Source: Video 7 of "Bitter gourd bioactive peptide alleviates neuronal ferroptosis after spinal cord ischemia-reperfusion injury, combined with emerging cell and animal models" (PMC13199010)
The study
The authors use BV-2 mouse microglial cells, exposed or not to CoCl2 (a chemical mimic of hypoxia), and rats with a temporarily clamped abdominal aorta, and test what BGBP, a peptide fraction under 10 kDa made from bitter gourd, does in them.

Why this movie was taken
It is one of four live-imaging movies, one per group (control, CoCl2, control + BGBP, CoCl2 + BGBP). By file number and the supplement's list, this is control + BGBP: no CoCl2, with BGBP (the study's working dose in cells is 1.6 mg/mL). Cells were seeded at 5,000 per well in a 96-well plate and grown for 24 h before treatment. Label-free phase-contrast images from an Incucyte system, single panel, grey; no fluorescent marker. One image every 4 h for 24 h; the file has 8 frames, about 7 of them distinct. No clock or scale bar is visible in the frames seen.

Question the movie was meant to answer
How do the number, coverage and shape of BV-2 cells not exposed to CoCl2 behave over 24 h with BGBP?

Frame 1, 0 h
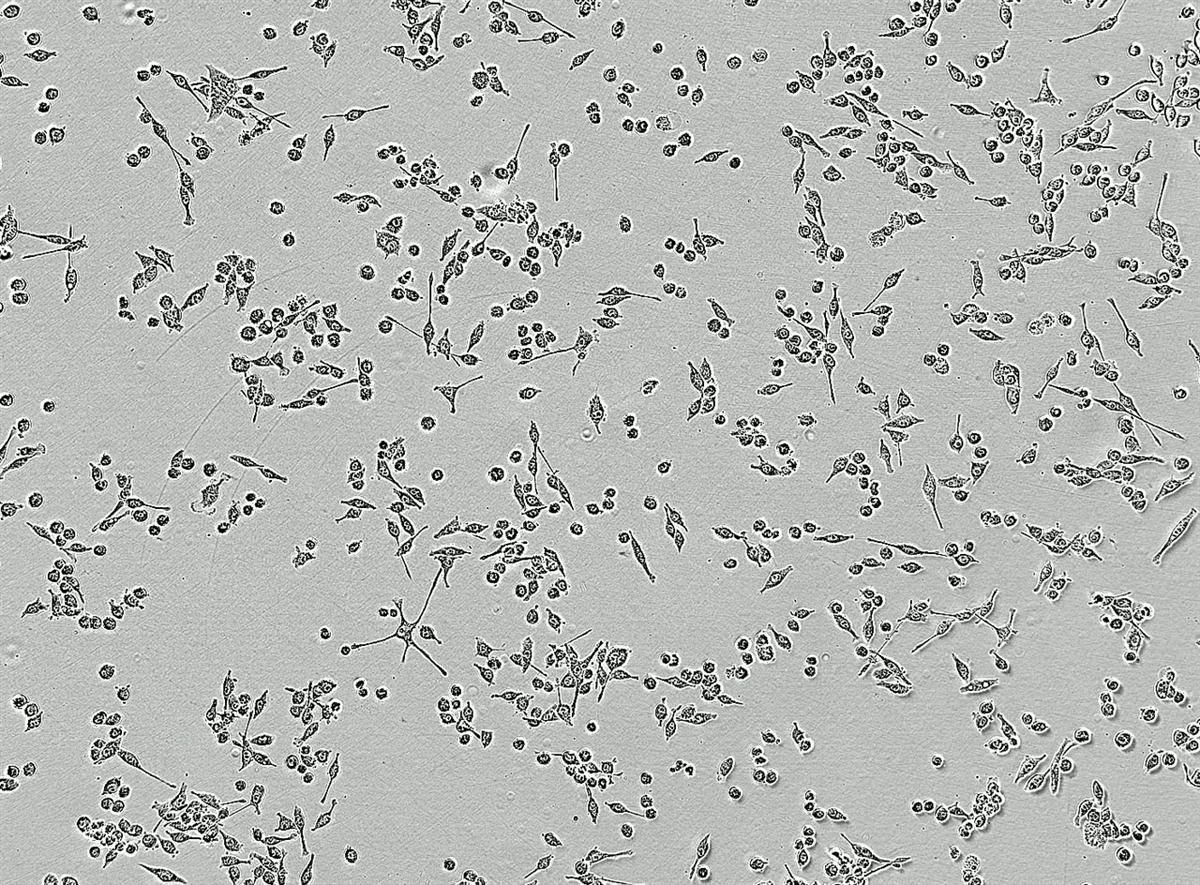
These are BV-2 cells, an immortalised mouse microglial line that keeps much of the behaviour of the brain's resident macrophages: they crawl on actin-driven protrusions, engulf debris, secrete cytokines and, unlike most microglia in a healthy brain, divide continuously. Unstimulated BV-2 cultures elsewhere are a mixture, about 44% rounded and the rest branched or flat (PMC3877838), and individual cells can switch form. If file order is right, this well has BGBP but no CoCl2, which imitates hypoxia by stabilising HIF-1α, and asks whether BGBP alone lets healthy cells attach, spread and multiply. That label is insecure: the file that should hold the untreated cells shows a rat instead.

At the start the population is attached and sparse, with cells covering about a fifth of the surface and leaving ample room to grow. Many cells are compact and round; others are bipolar, with long thin processes, and a few are broad or branched, including one star-shaped cell with several long arms. The cells already sit closer together than chance would place them, in small groups and pairs, probably families of daughters from the 24 h before treatment, although migration and uneven seeding could also gather them. A few ragged, granular cells may be stressed or dying, but phase contrast alone cannot establish viability. Roundness is equally ambiguous: it can mean mitosis, weak adhesion or an unstimulated state. This frame is the baseline, not yet evidence of a peptide effect.

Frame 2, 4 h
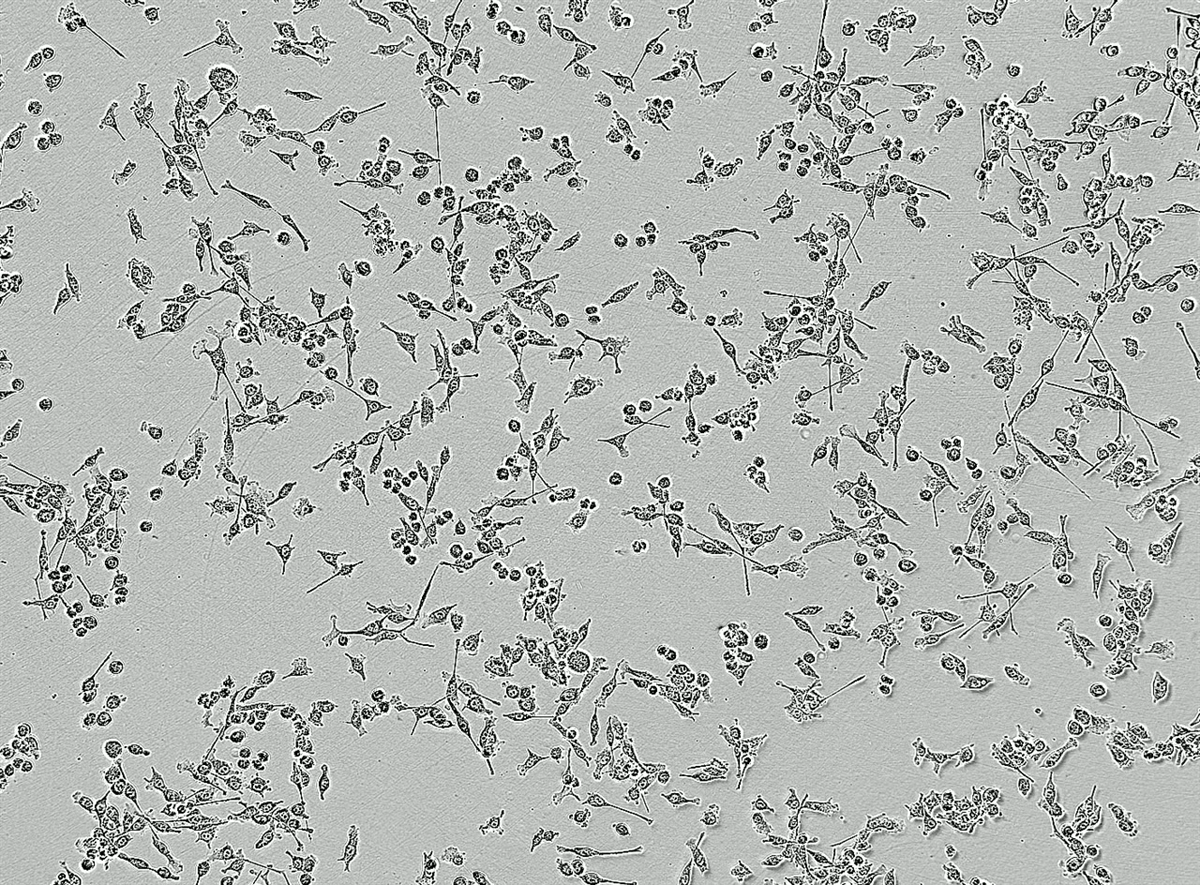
Over these four hours the microglia have shifted from compact towards spread, motile forms. Many cells that were round or smoothly spindle-shaped have given way to cells with ruffled, fan-shaped edges and several short processes, and isolated round cells are about half as many. In macrophage-lineage cells such edges are typically lamellipodia, built by Rac-driven branched actin and anchored by new integrin adhesions, so the cytoskeleton and adhesion machinery appear to be working.

The cells cover about a third more surface while the number of cell bodies rises by only about a tenth, so each cell occupies roughly a fifth more area. Flattening therefore explains most of the gain, with some division and perhaps migration; at four-hour spacing single cells cannot be followed reliably. Groups are larger and more interlinked. No widespread detachment appears, which argues against acute toxicity from the treatment.

The two companion wells available for comparison flatten by a similar amount over the same interval, so recovery from medium change and handling is the simplest explanation of the area gain. The ruffling is more striking here than in those wells, so a contribution from the treatment, such as mild activation by something in the plant extract, remains open.

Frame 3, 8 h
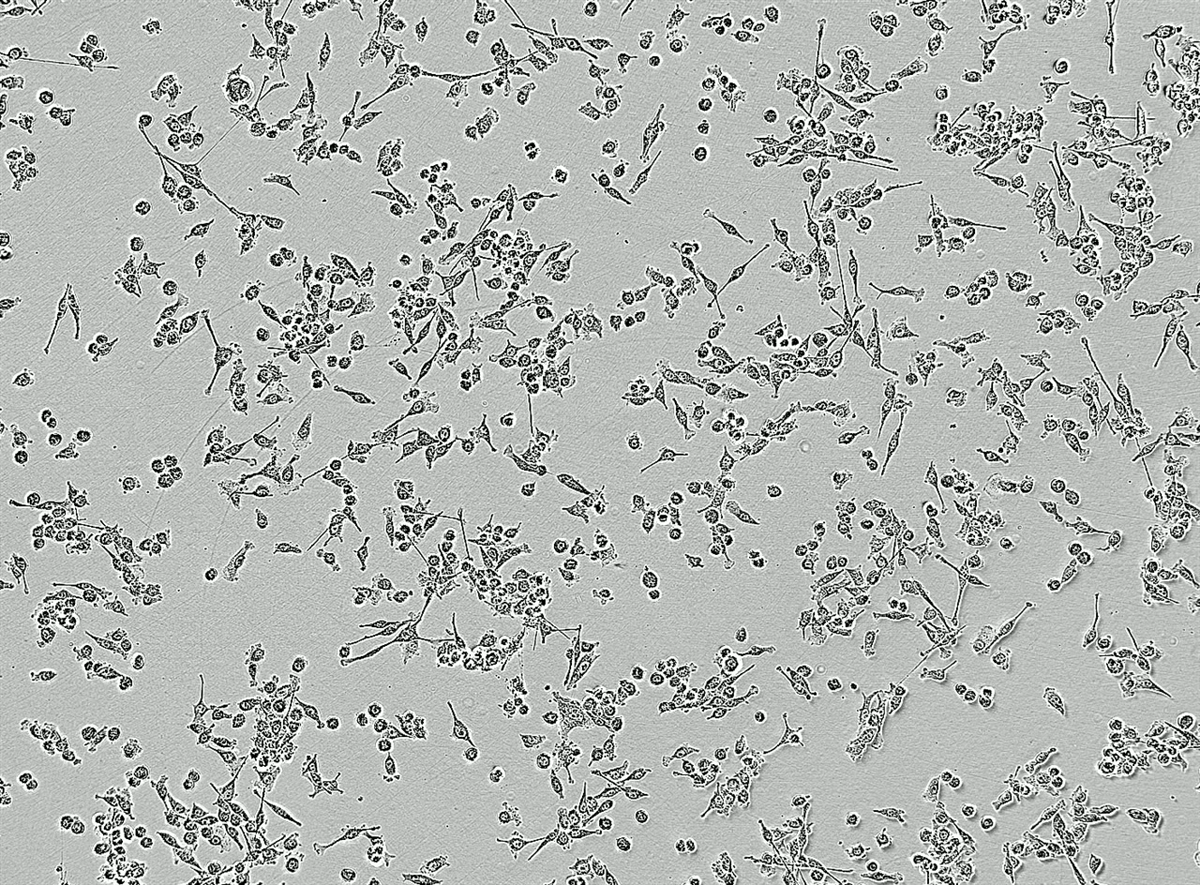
Tight knots of rounded, bright-rimmed cells now appear inside the microglial groups, while the population keeps expanding. Spindle and ruffled cells surround many of these knots, and much of the surface between groups stays open, so lack of space is not forcing the rounding. The crowding is local: taken over the whole field, cells are no more clumped for their number than at 4 h, and the groups have regrouped rather than merged into one mass.

Two processes could build the knots: daughters staying near their birthplace, and motile cells being drawn to or held by neighbours. Microglia elsewhere move toward ATP and chemokines, but no signal is visible here. Cell bodies are about a tenth more numerous, which fits continued division at a doubling time near a day.

Rounded cells have become more common again and ruffled edges less so, although each cell still covers more area than at 0 h. The ruffling of the 4 h cells thus looks like a burst, and part of the spreading has lasted. The knot cells could be mitotic, piled up or loosely attached; a few may be dying, but there is no general loss of cells.

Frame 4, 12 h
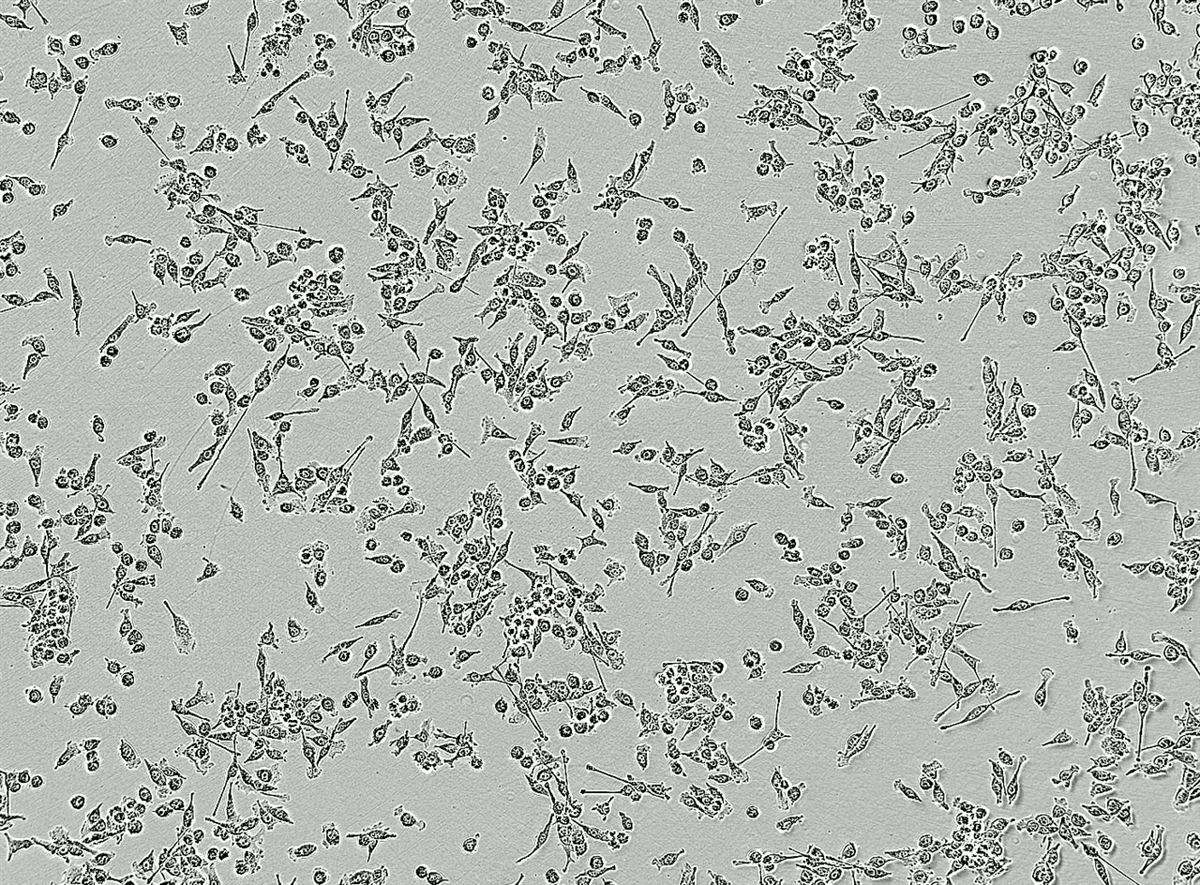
The microglia keep increasing, by roughly a tenth in number and a sixth in coverage, while their islands rearrange, so these groups behave as loose, changing gatherings rather than fixed colonies. The large central island has opened into a spread, spindle-rich patch beside a tight knot of bright-rimmed round cells. Two crowded sites elsewhere, already holding knots at 8 h, stay occupied in nearly the same places although the cells in them have rearranged, so some gathering places last longer than the arrangement of their cells. Spindle and fan-edged cells now occupy some ground that was bare at 8 h, which fits crawling as well as division.

Cells in the knots may be dividing, piled on neighbours or weakly attached to the plastic; BV-2 cells adhere less strongly than primary microglia (PMC5964710), so death is not the default reading. Long, thin processes persist alongside ruffled edges, suggesting that cells still polarise and remodel their actin. Twelve hours of treatment has caused no visible collapse of the population, but whether it alters growth needs an identified untreated well.

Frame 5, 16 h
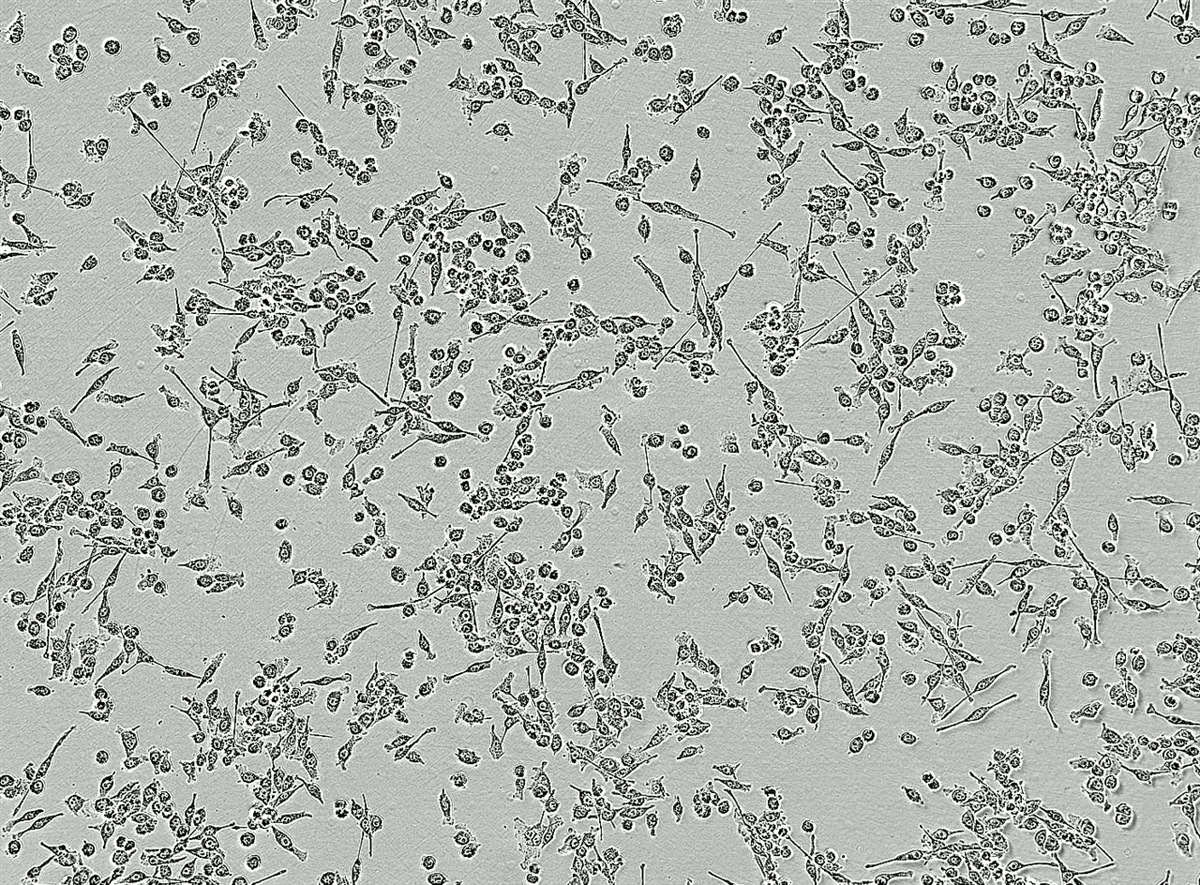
The microglia keep multiplying and linking up, and their knots differ in how long they last. The tight, bright-rimmed knot at the centre has loosened into a broader patch of round and spindle cells, whereas the two crowded sites that held knots at 8 h are still packed with bright-rimmed cells in nearly the same places. The cells there may have been exchanged, since individuals cannot be followed. Mass death in the central knot would more likely have left debris or a gap, so its loosening favours crowding, weak adhesion or mitosis.

Cell bodies are about a tenth more numerous, and many round ones sit in pairs, foursomes or short rows, as recent daughters might before they spread or crawl apart. Neighbouring groups touch more often, so a much larger share of the cells now belongs to one connected mass. Cells with very long, thin processes remain common, some reaching across open ground to other groups. In polarised cells such processes usually depend on microtubules, and some may be trailing tails left by slow rear detachment. Broad ruffled edges are still present on many spread cells, and the area covered per cell has hardly changed, so the culture keeps its mix of forms.

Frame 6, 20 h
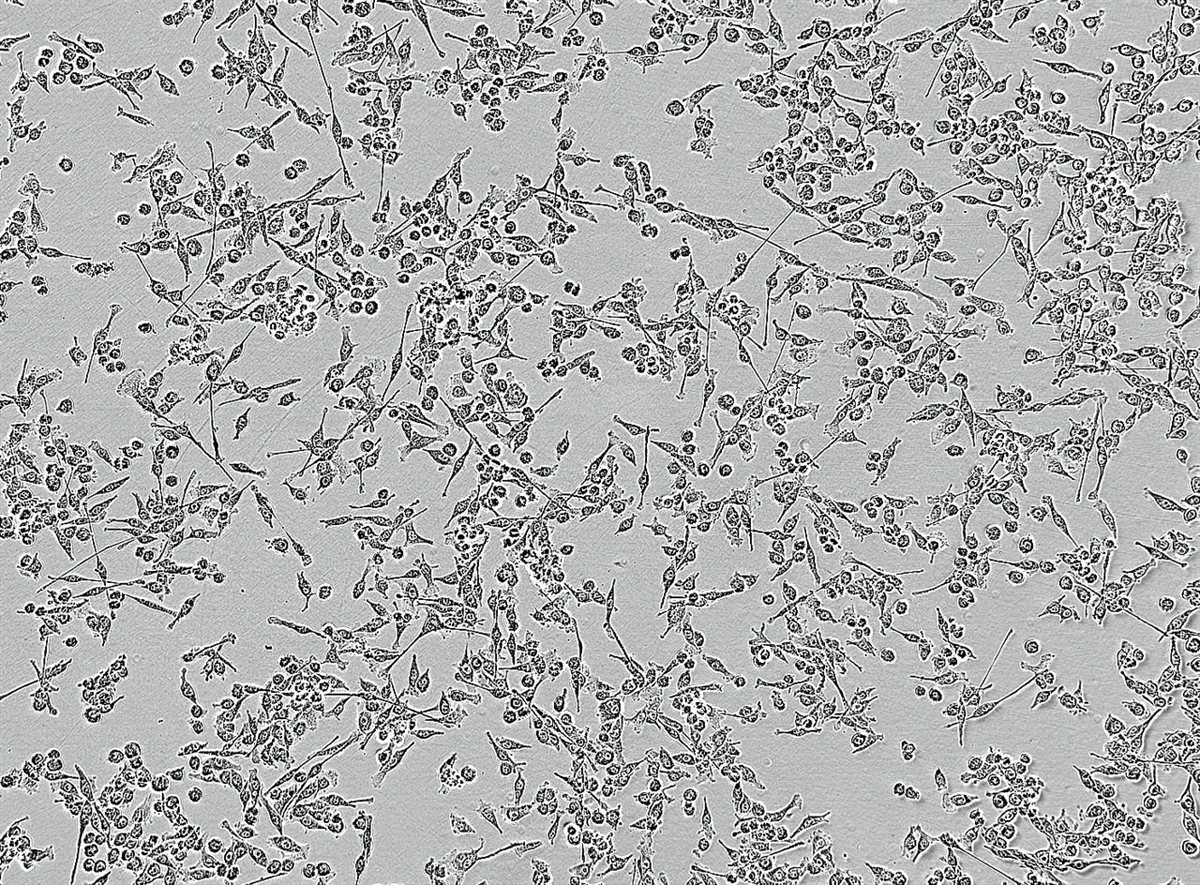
The microglia multiply faster in this interval and join up: cell bodies rise by nearly a fifth and coverage by about a quarter, and groups still separate at 16 h now merge into an irregular network of spindle and round cells that takes in most of the population. Spread, spindle and multipolar cells occupy much of the sparse ground between the denser groups, where growth alone would probably have enlarged existing clumps, so crawling is likely contributing. Several of these cells have broad, ruffled edges.

The two long-lived knots remain close to where they were, but one now differs. It is a compact, rounded, bright-rimmed heap, whereas its neighbour has turned ragged, with small dark and bright bodies in place of clear cell outlines. Piling up and mitosis remain possible, but the fragmented look makes some death there plausible, and BV-2 cells elsewhere engulf such remains. Any loss is local, outpaced by population growth, and cannot be pinned on the treatment without the untreated well. Open surface remains, so space is not yet limiting overall.

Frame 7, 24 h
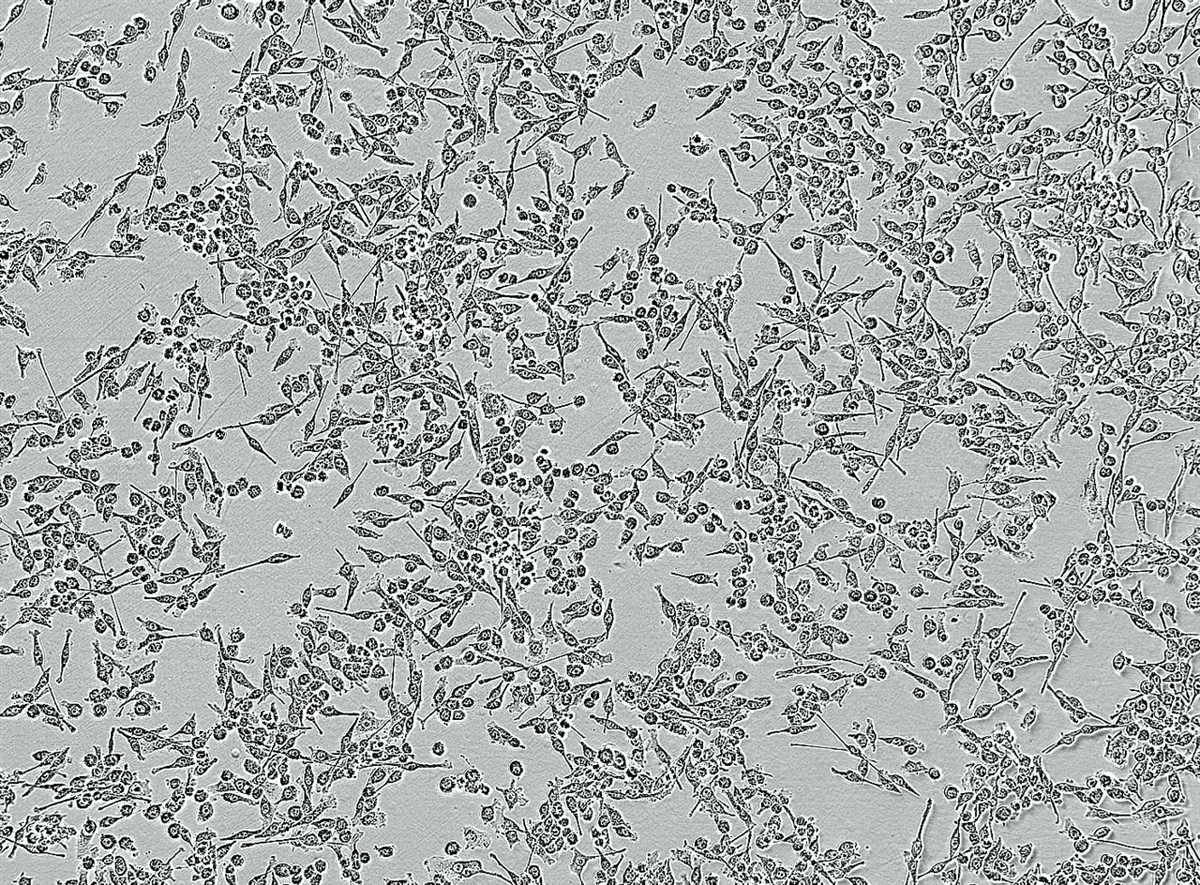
The microglia are still expanding at 24 h, adding about a fifth more cell bodies since 20 h, the largest proportional gain of the series, so growth shows no slowing. Spindle and multipolar cells now occupy much of the ground that was open between groups, and spindle cells spaced apart there suggest crawling as well as division. Coverage has risen from about a fifth at the start to about half, and cell bodies have roughly doubled, a doubling time close to a day. Each cell also covers about a third more area, most of that gained by 4 h, so division is the larger cause and spreading the smaller.

Where the ragged cluster lay at 20 h, a compact group of outlined, bright-rimmed round cells now borders spindle cells, with little fragmented material. Either the cells there were crowded rather than dying, or remains were engulfed or carried away and neighbours moved in; four-hour sampling cannot choose between these. Pairs and rows of round cells persist beside long-processed and ruffled ones, so the culture keeps its mixed forms.

The treatment therefore allowed attachment, shape change and growth for 24 h without visible mass loss; whether it speeds or slows growth requires an identified untreated well.

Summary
BV-2 microglia combine growth with movement: they attach, divide and remodel their cytoskeleton as they change shape and crawl. At 0 h, sparse round, spindle and occasional multipolar cells covered about a fifth of the surface. By 4 h many had spread with ruffled edges, probably through lamellipodia, and coverage rose by a third while cell number rose by only a tenth. At 8 h the ruffling had eased and knots of bright-rimmed round cells appeared inside the groups. From 12 to 16 h a central knot formed and loosened while two other crowded sites persisted. By 20 h groups had joined into an irregular network, which filled further by 24 h, when coverage was about half. Round, spindle and ruffled cells coexisted throughout, suggesting a fluctuating mix rather than one lasting activated state. Division drove most of the expansion, with spreading contributing mainly in the first four hours. A ragged cluster at 20 h raised the possibility of local death, but no widespread loss followed.

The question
The movie answers the question partly. Cell bodies roughly double in 24 h (about 900 to 1,900 in the field by automatic count, missing some crowded cells), with the fastest gains after 16 h, and coverage goes from about a fifth to about half. Shapes remain mixed, with most of the rise in area per cell complete by 4 h. If this is control + BGBP, the peptide is compatible with attachment and growth, without obvious mass toxicity. That identity is not secure: the file numbered as the untreated control shows a rat test, so file order does not match the supplement's list. Two companion wells of uncertain group expanded about 2.5-fold, somewhat more than this one, and flattened similarly in the first four hours. With one field per well and unconfirmed labels, stimulation or slowing by BGBP remains unknown.

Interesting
First, cells sat closer together than chance from the start, although space was free, and this excess faded as the field filled. Daughters may stay together, or neighbours may attract one another through ATP or chemokines. The crowding is clear, its cause is not. Imaging every few minutes with lineage tracking would separate these. Apyrase or P2Y12 blockade could help only if these cells express the receptor, since BV-2 chemotaxis genes differ from those of primary microglia (PMC5964710).

Second, bright-rimmed knots form and loosen, yet two sites stay crowded from 8 to 24 h. They could be sites of division, weak adhesion, or death with engulfment. I am confident they exist but unsure what they are. Phospho-histone H3, annexin V and a phagocytosis reporter would help.

Third, long, thin processes reach across gaps, some toward other groups, at 16 and 20 h. They may be polarised protrusions, trailing tails or, less certainly, tunnelling nanotubes, the F-actin-dependent connections that microglia form elsewhere (PMC8527836). Actin and tubulin staining, high-resolution imaging and dye-transfer assays could distinguish them, and untreated cells would show whether BGBP matters.

